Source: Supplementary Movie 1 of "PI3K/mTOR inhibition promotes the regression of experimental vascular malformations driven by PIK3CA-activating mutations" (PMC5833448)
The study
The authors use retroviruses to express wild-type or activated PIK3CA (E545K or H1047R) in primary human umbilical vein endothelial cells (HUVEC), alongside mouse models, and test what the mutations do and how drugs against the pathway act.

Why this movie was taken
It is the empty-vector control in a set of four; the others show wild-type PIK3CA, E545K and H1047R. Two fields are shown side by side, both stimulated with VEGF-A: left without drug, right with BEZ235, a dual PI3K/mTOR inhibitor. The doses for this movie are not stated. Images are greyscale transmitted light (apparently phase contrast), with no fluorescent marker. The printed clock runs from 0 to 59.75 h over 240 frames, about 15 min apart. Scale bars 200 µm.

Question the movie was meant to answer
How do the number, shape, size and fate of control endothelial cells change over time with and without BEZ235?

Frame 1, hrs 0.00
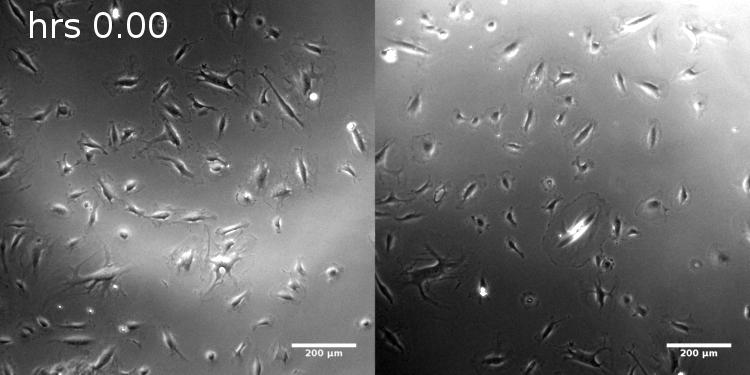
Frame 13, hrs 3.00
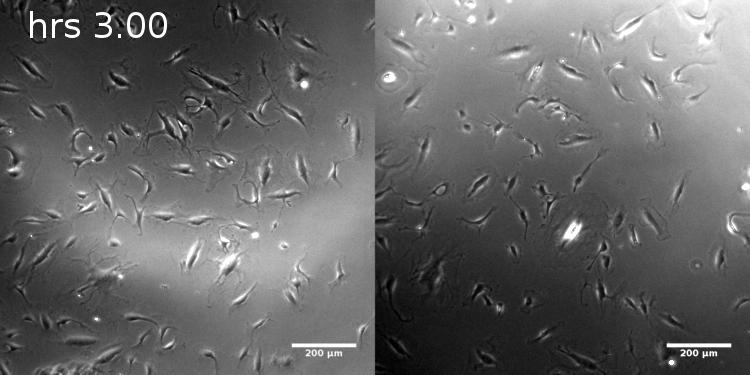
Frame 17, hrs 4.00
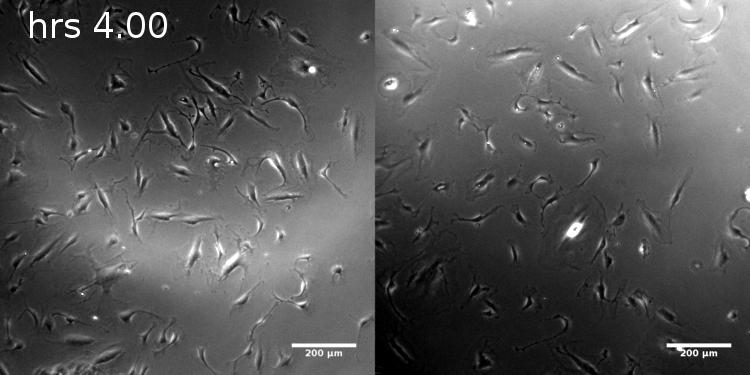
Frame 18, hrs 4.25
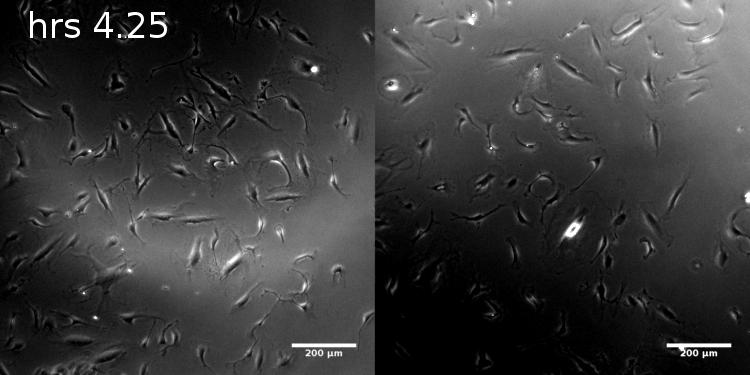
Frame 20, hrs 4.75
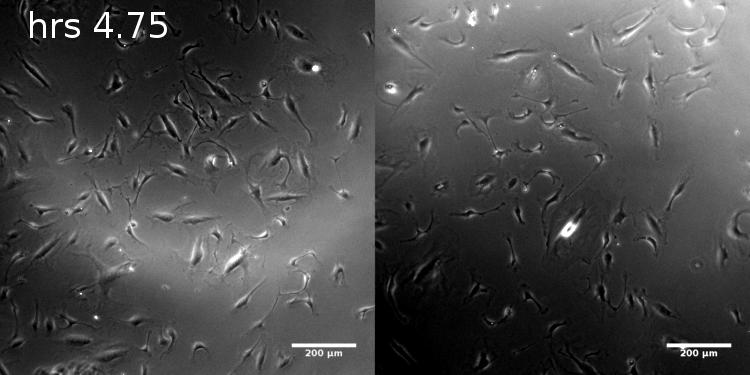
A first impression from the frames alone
The two treatment panels contain the same cells at the same time, so they are overlapping fields of one culture. Seen: the same cells appear in both strips at one fixed displacement with no time lag. Examples are the hooked cell at 4 h, the U-shaped cell at 8.25 h, the sphere with a small companion at 26.5 h, the oval nest at 52.75-55.25 h and the clump at 57-59.75 h. Separate drug and no-drug wells cannot share cells. Inference: the wrong field was probably paired during assembly or labelling, and the culture's treatment is unknown. Any untreated versus BEZ235 contrast drawn from this movie has no basis, although quantification in the paper may come from other files.

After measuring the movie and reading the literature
"Untreated" and "drug" panels show same cells
In the control movie of this paper, the bottom quarter of the "drug-treated" picture and the top quarter of the "untreated" picture show the same living cells at the same moments in all 240 frames, so both almost certainly come from one dish and the movie cannot show what the drug does to control cells.

What could not be tested comes first: no original files, well numbers or stage positions are available, so the cause of the finding is inferred, and which treatment the culture had is unknown.

The movie is meant to show control endothelial cells under VEGF-A, without BEZ235 on the left and with it on the right. Separate treatments need separate cultures, which cannot share cells. Here they do.

The bottom 97 rows of the right panel match the top 97 rows of the left panel in 240 of 240 frames. The shift stays at 277-278 rows and 7-8 columns, correlation is 0.71-0.85, and the peak stands at least 3.9 times above any other shift. Of 198 dark bodies in the left strip, 169 have a partner within 4 px in the right strip, against 3 in wrong rows; 29 were unpaired. The match is best at zero lag and fades over 15-min steps as each field loses likeness to itself. Hooked, U-shaped, clustered and forked cells pair by eye.

A pasted strip is unlikely but not fully excluded. There is no seam, and the offset jitters by a fraction of a pixel, as when a motorised stage revisits two neighbouring positions in one well. Fine noise is not shared, but simulation shows heavy compression could also erase it in a copy. Two overlapping fields of one culture is the reading I commit to (about 96%). That a position or label was mixed up at assembly is inference; the pixels say nothing about intent.

The same test finds no overlap in 0 of 3 other movies' panel pairs, that is, none, although it recovers planted overlaps (18 of 18). Small overlaps and fine time shifts there remain untested.

The consequence is limited. The paper cites all four movies for the statement that under BEZ235 senescent cells die and others stop dividing. For control cells this movie cannot support such a contrast. The drug measurements in Fig. 5, S2 and S3 come from other assays and are not touched.

The source paper does not mention the overlap, and no correction was found. Shifted overlap between panels labelled as different conditions is a known class, "duplication with repositioning" (PMC4941872), and assembly error is a documented cause of duplication (PMC12505991). What is new is only this instance, in a time-lapse movie. Incidentally, two staining panels of Fig. 2D look identical by eye, which I could not measure.

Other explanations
1. A compositing step copied a strip from one panel into the other (about 3%). For: it would give shared cells, and unshared noise does not exclude it under heavy compression. Against: no seam at rows 97 or 278, cells run on across the border by eye, and the offset jitters from frame to frame, which a fixed paste would not do. Even then the labels would be wrong for that strip.
2. Chance resemblance or registration artefact (<0.1%). Against: overlays masked, background flattened, same shift in 240 of 240 frames, decay with time lag as for live cells, absent in 3 of 3 other movies, positive control 18 of 18.
3. Two treatments in one dish, such as an insert or laminar stream (<1%). For: no time-lapse method was found in the Methods read. Against: the shared strip would be both treated and untreated; nothing of the kind is described.
4. Time-shifted views of one well (<0.1%). Against: best match at zero lag.
5. Caption right for one panel and only the other misfiled. A version of the best explanation; cannot be separated from "both misfiled" without metadata.

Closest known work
Nearest: PMC4941872 (opened), a survey of 20,621 papers; its category II is "duplication with repositioning", a clear region of overlap with one image shifted. Its Fig. 3A shows panels for different conditions whose overlap suggests one specimen, later corrected. Same: shifted overlap between panels labelled as different conditions. Different: still images there, a 240-frame movie here. Left as new: only this instance, in this paper.
PMC12505991 (opened): journal screening pilot listing mislabelled folders and human error in figure assembly among causes. Same kind of cause (inferred here); different material.
PMC5833448 (source, opened): does not mention the overlap.
One search for supplementary-movie cases returned nothing relevant.

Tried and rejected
Copied strip: no seam, but the noise test alone is not decisive. Apparent row steps near 96 and 280 in a check are 8-row compression blocks.
Overlap among other panels, across genotypes, flipped or rotated: none. Correlations of 0.2-0.5 in small overlaps of other movies came at a different shift each time. 378 lagged pairings found nothing (max z 25.6) but sampled lags only every 8 h, so they carry little weight.
Naming the treatment from cell behaviour: crude dark-body counts (left 161 to 118, right 138 to 152) depend on lighting, and automated bright-round events were, in the sampled montages, mostly migrating or blebbing cells and debris. Treatment stays unknown.
Background shading as a same-well test: inconsistent (r 0.43, 0.25, 0.00), so not used.

